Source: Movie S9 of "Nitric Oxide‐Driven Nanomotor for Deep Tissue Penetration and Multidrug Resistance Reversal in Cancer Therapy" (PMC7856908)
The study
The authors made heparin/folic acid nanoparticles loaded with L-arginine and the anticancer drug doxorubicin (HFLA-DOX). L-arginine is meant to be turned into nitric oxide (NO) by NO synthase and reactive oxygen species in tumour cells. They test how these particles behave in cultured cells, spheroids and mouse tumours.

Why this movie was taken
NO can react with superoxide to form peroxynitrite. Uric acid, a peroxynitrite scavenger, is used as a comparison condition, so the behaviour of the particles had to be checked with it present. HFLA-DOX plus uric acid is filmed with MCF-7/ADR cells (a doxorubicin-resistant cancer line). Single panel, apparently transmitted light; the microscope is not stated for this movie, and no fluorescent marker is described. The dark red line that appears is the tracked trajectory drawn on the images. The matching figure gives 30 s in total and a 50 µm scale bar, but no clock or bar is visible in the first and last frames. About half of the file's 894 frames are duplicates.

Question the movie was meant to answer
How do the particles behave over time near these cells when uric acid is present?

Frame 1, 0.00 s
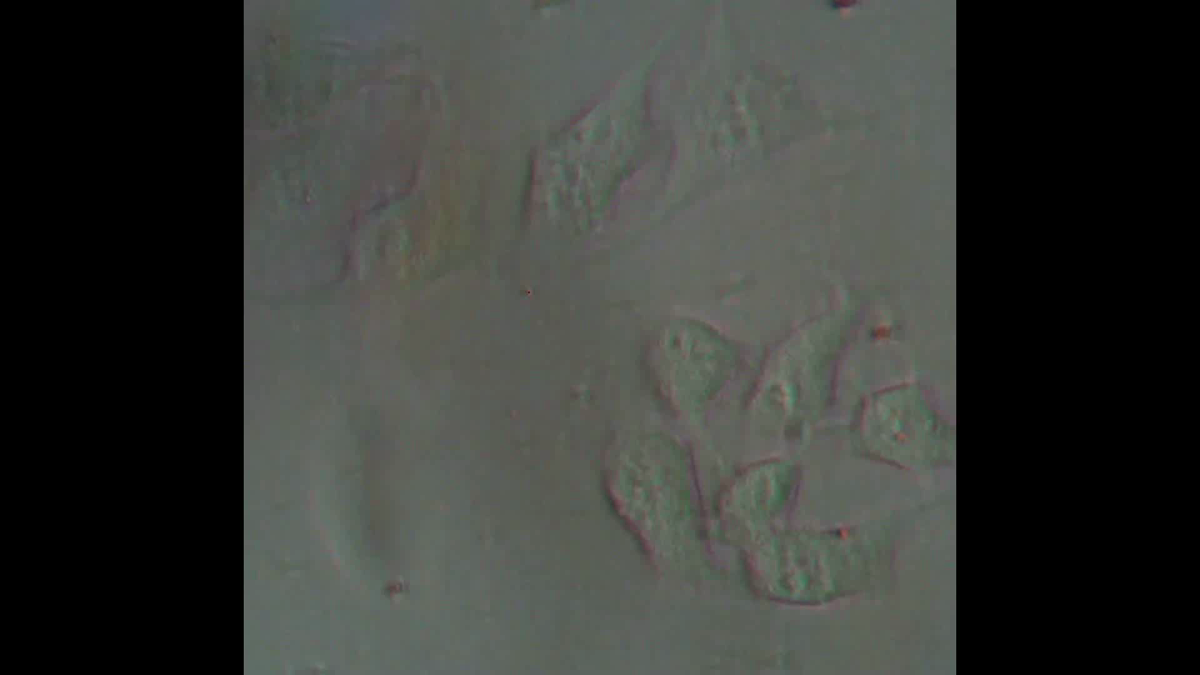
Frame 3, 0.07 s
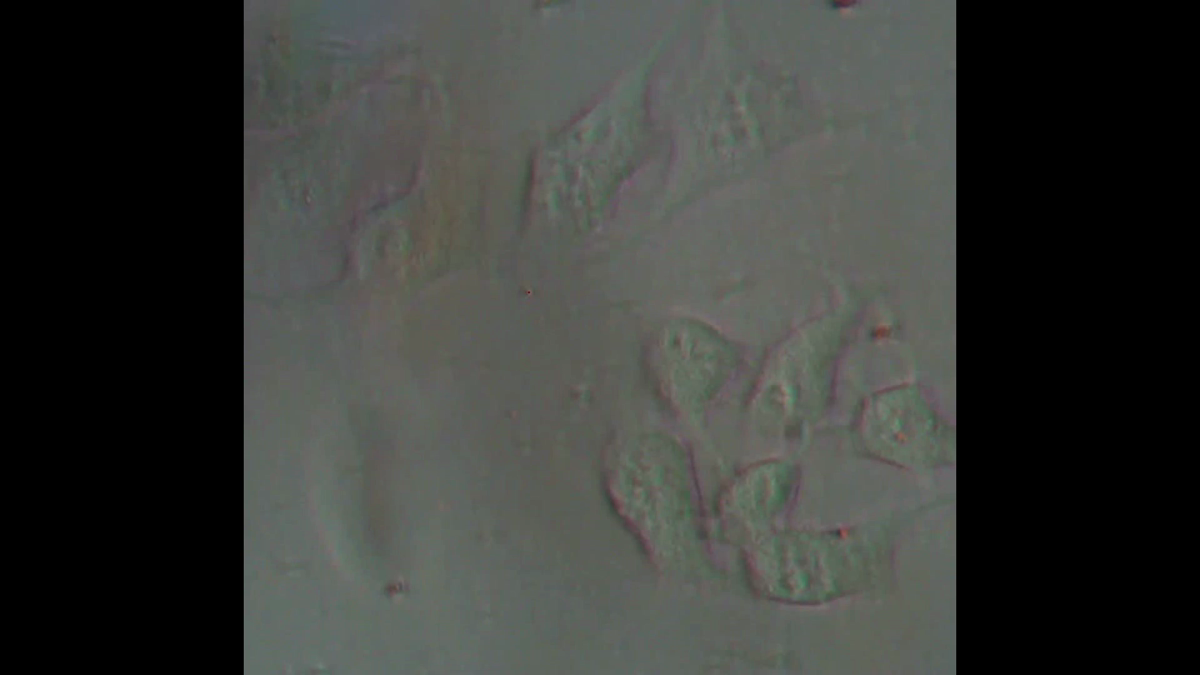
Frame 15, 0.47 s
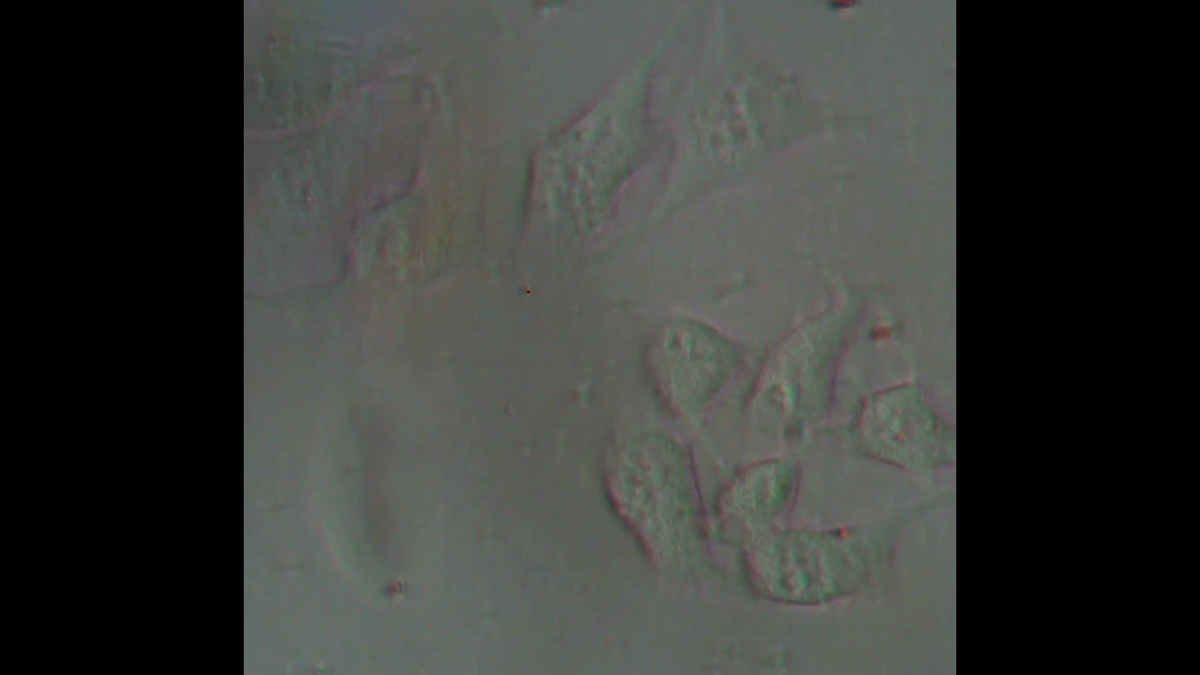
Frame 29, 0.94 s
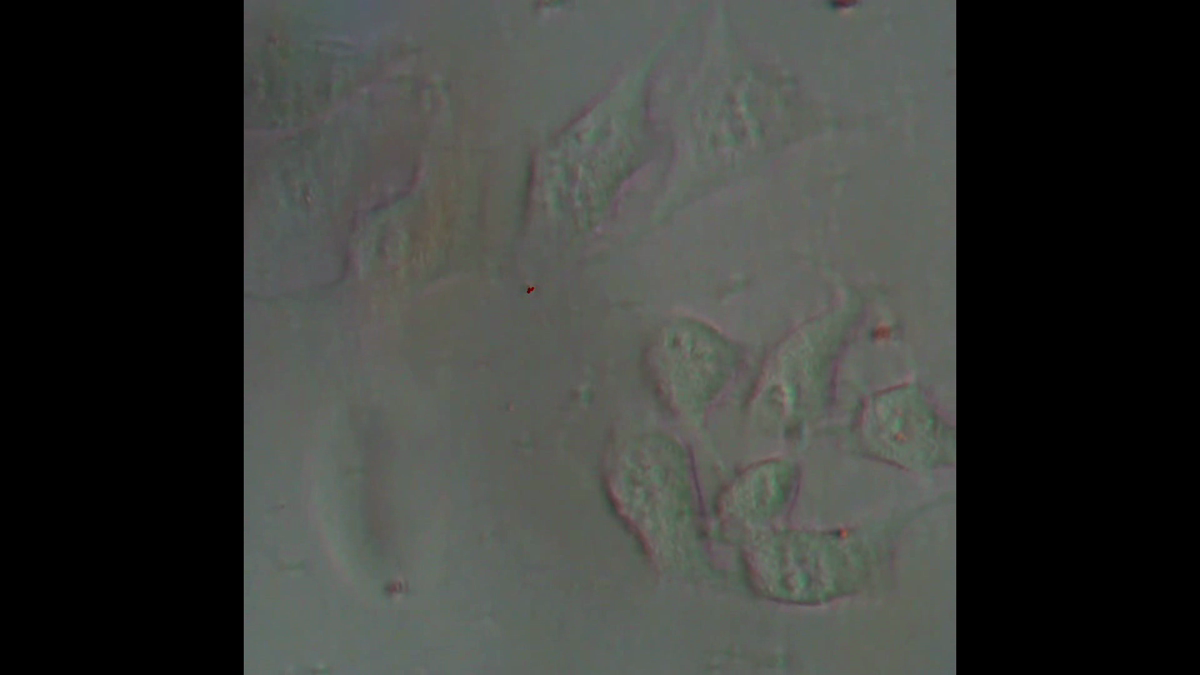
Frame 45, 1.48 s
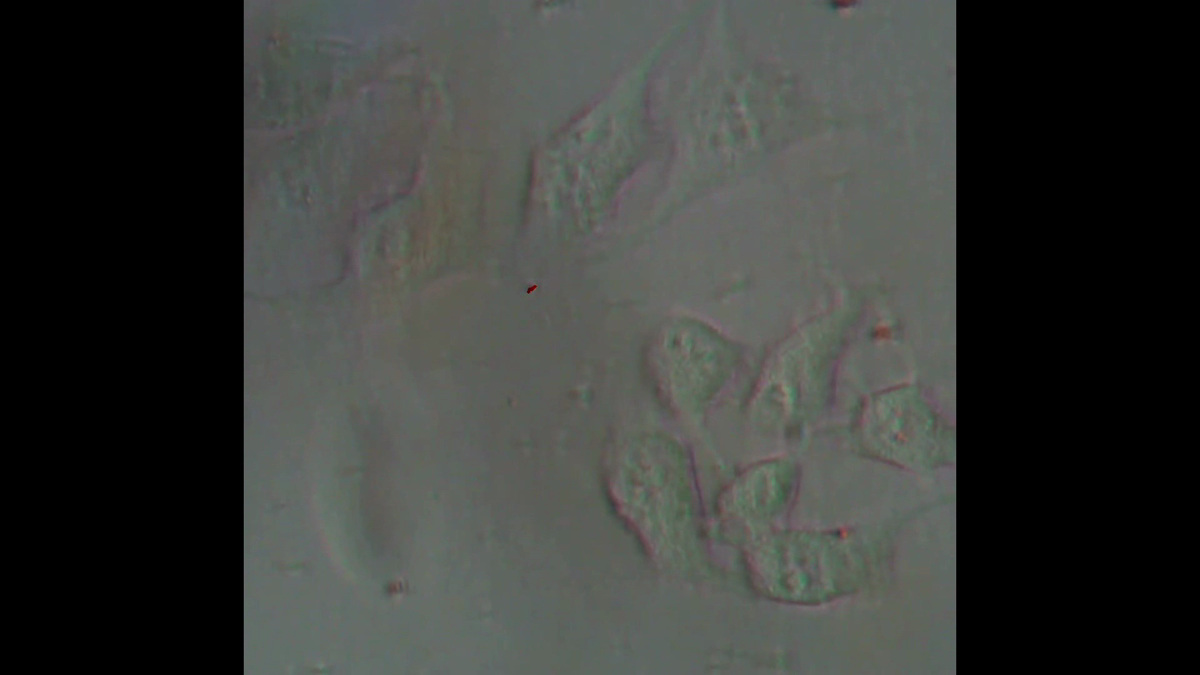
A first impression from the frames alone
Untracked specks share the tracked particle's overall heading and pace, so much of the 'directed' motion may be bulk flow. Seen: the unmarked gap speck can be followed moving obliquely toward the upper cells at nearly the tracked particle's net rate. Two specks beyond the lower cells move the same way while cells and attached specks stay fixed. Inference: independently self-propelled particles should have scattered headings, and attraction to the nearest cells should give different headings at different places. A common heading points to flow or convection with jittering particles carried in it. This matters because the drawn track alone looks like persistent propulsion with uric acid present.

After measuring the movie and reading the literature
"Self-propelled" drug particles mostly drift with the liquid
In a film meant to show a drug particle swimming under its own chemical power, seven unmarked specks travel the same way as the marked one, and loose objects also drift in the two "no movement" control films, so most of the directed travel looks like liquid flow, although no inert-bead test exists to prove it.

The authors ask whether particles that make nitric oxide still move when uric acid is present. They mark one speck near drug-resistant breast cancer cells and its red trail climbs the image. The first reader suspected that unmarked specks move the same way.

The decisive tests, inert beads and a sealed cell-free dish, do not exist for these files. What follows is co-motion seen and flow inferred.

Co-motion is real. A survey blind to speck identity gave 33 moving hits where a time-shuffled movie gave none. Followed one by one, 7 of 7 unmarked specks head between 53 and 104 degrees; the marked one heads at 75 (p about 0.0003). Cells stay fixed. Speeds range from 2.2 to 7.6 px/s against 3.4, so direction is shared closely and pace only loosely. Nearby cells lie in different directions, which argues against attraction.

The controls matter most. The paper says motion is suppressed by NO-synthase inhibitor and absent with macrophages. Of six marked control specks, five hardly move and one wanders 12 by 18 px. Yet 4 of 4 objects followed with macrophages drift rightward at about 2.0-2.5 um/s, if the unlabelled bar is 50 um, and 2 of 2 followed with inhibitor drift at about 1.5 um/s. The marked 'motor' makes about 1.8 um/s. One drifter is a rod far too large to be a 45 nm particle. That the marked control specks are stuck is inference; several drifters are out of focus, so they may sit in faster liquid.

The paper's quantitative argument is a parabolic mean square displacement. Unmarked specks give one as well. Ten of ten published HFLA-DOX tracks lie near one axis. A free 45 nm sphere would spread more than either published curve, so the imaged specks are probably aggregates or debris (inference).

Against this reading: subtracting pooled unmarked drift leaves the marked speck about 1.1 um/s, from uneven flow or a smaller active part; in Movie S7 only 1 of 3 unmarked specks clearly matches, and that movie's noisy survey showed no common heading; specks in the main movie may be particle clumps; Movie S2 was not opened.

The pitfall is known. A 2019 paper shows by simulation that convection bends the curve and is recognised as joint movement. Left as new is that it appears in this paper's movies, including both negative controls. The finding concerns the bright-field motion evidence only, not the drug effects.

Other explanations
1. Independent NO self-propulsion as main cause of net travel, about 5%. For: NOS-inhibitor and macrophage controls as the authors read them; scattered S7 specks; residual 1.1 um/s. Against: 7 of 7 shared heading; drift of large objects inside both controls.
2. Attraction to cells, about 4%. For: the marked track ends at a cell. Against: left, lower-left and lower-right specks run parallel rather than to their nearest cells.
3. Flow generated collectively by NO chemistry (as in PMC11522643), about 6%. For: gives a common heading. Against: drift of like speed with NOS inhibited and with macrophages. Untested by a particle-free dish.
4. Stage drift, under 1%. Against: cells and attached specks fixed.
5. Compression or tracking artefact, about 2%. Against: shuffled and displaced-seed nulls; gap speck visible by eye.
6. Mixed: flow plus a smaller active component. Not excluded and compatible with the 80% above.

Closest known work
Nearest: PMC6744498 (opened), 2019: simulates convection added to Brownian tracks, shows it bends the mean square displacement upward, and says joint movement of all particles identifies convection. Same: principle and test. Left as new: only its application here, namely co-moving unmarked specks in Movie S9 and drifting objects in the S3 and S8 controls.
PMC11522643 (opened): directional movement of enzyme nanomotor swarms comes from buoyancy. Same: convective transport. Different: reaction-generated, chamber scale.
PMC6393443 (opened): parent NO nanomotor paper; tracks read as propulsion, no drift discussion in the passages found. Its correction PMC6529415 was seen in the search only, not opened.
No re-analysis of these movies turned up in six searches, which reach only titles and abstracts of open papers.

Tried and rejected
Nearest-neighbour linking of all dark spots: swamped by cell texture and compression noise; only high-contrast tracks kept. Shift-and-stack survey in S7, S8, S3: dominated by cell flicker, focus change and repeated hits on large objects; its pooled headings (S7 R 0.12, which taken at face value speaks against common drift; S8 R 0.56; S3 R 0.68) were not used, and objects were followed one by one instead. Third S3 blob lost. S7: one speck at -92 deg (12.7 px/s) matches the marked -94 deg (5.8 px/s) in direction only; another is at -139 deg; a third read 146 deg at 1.8 px/s with weak signal, opposite in vertical sense to its projection trail, so unreliable but counted against. These specks are hard to see in single frames. S1 viewed only.

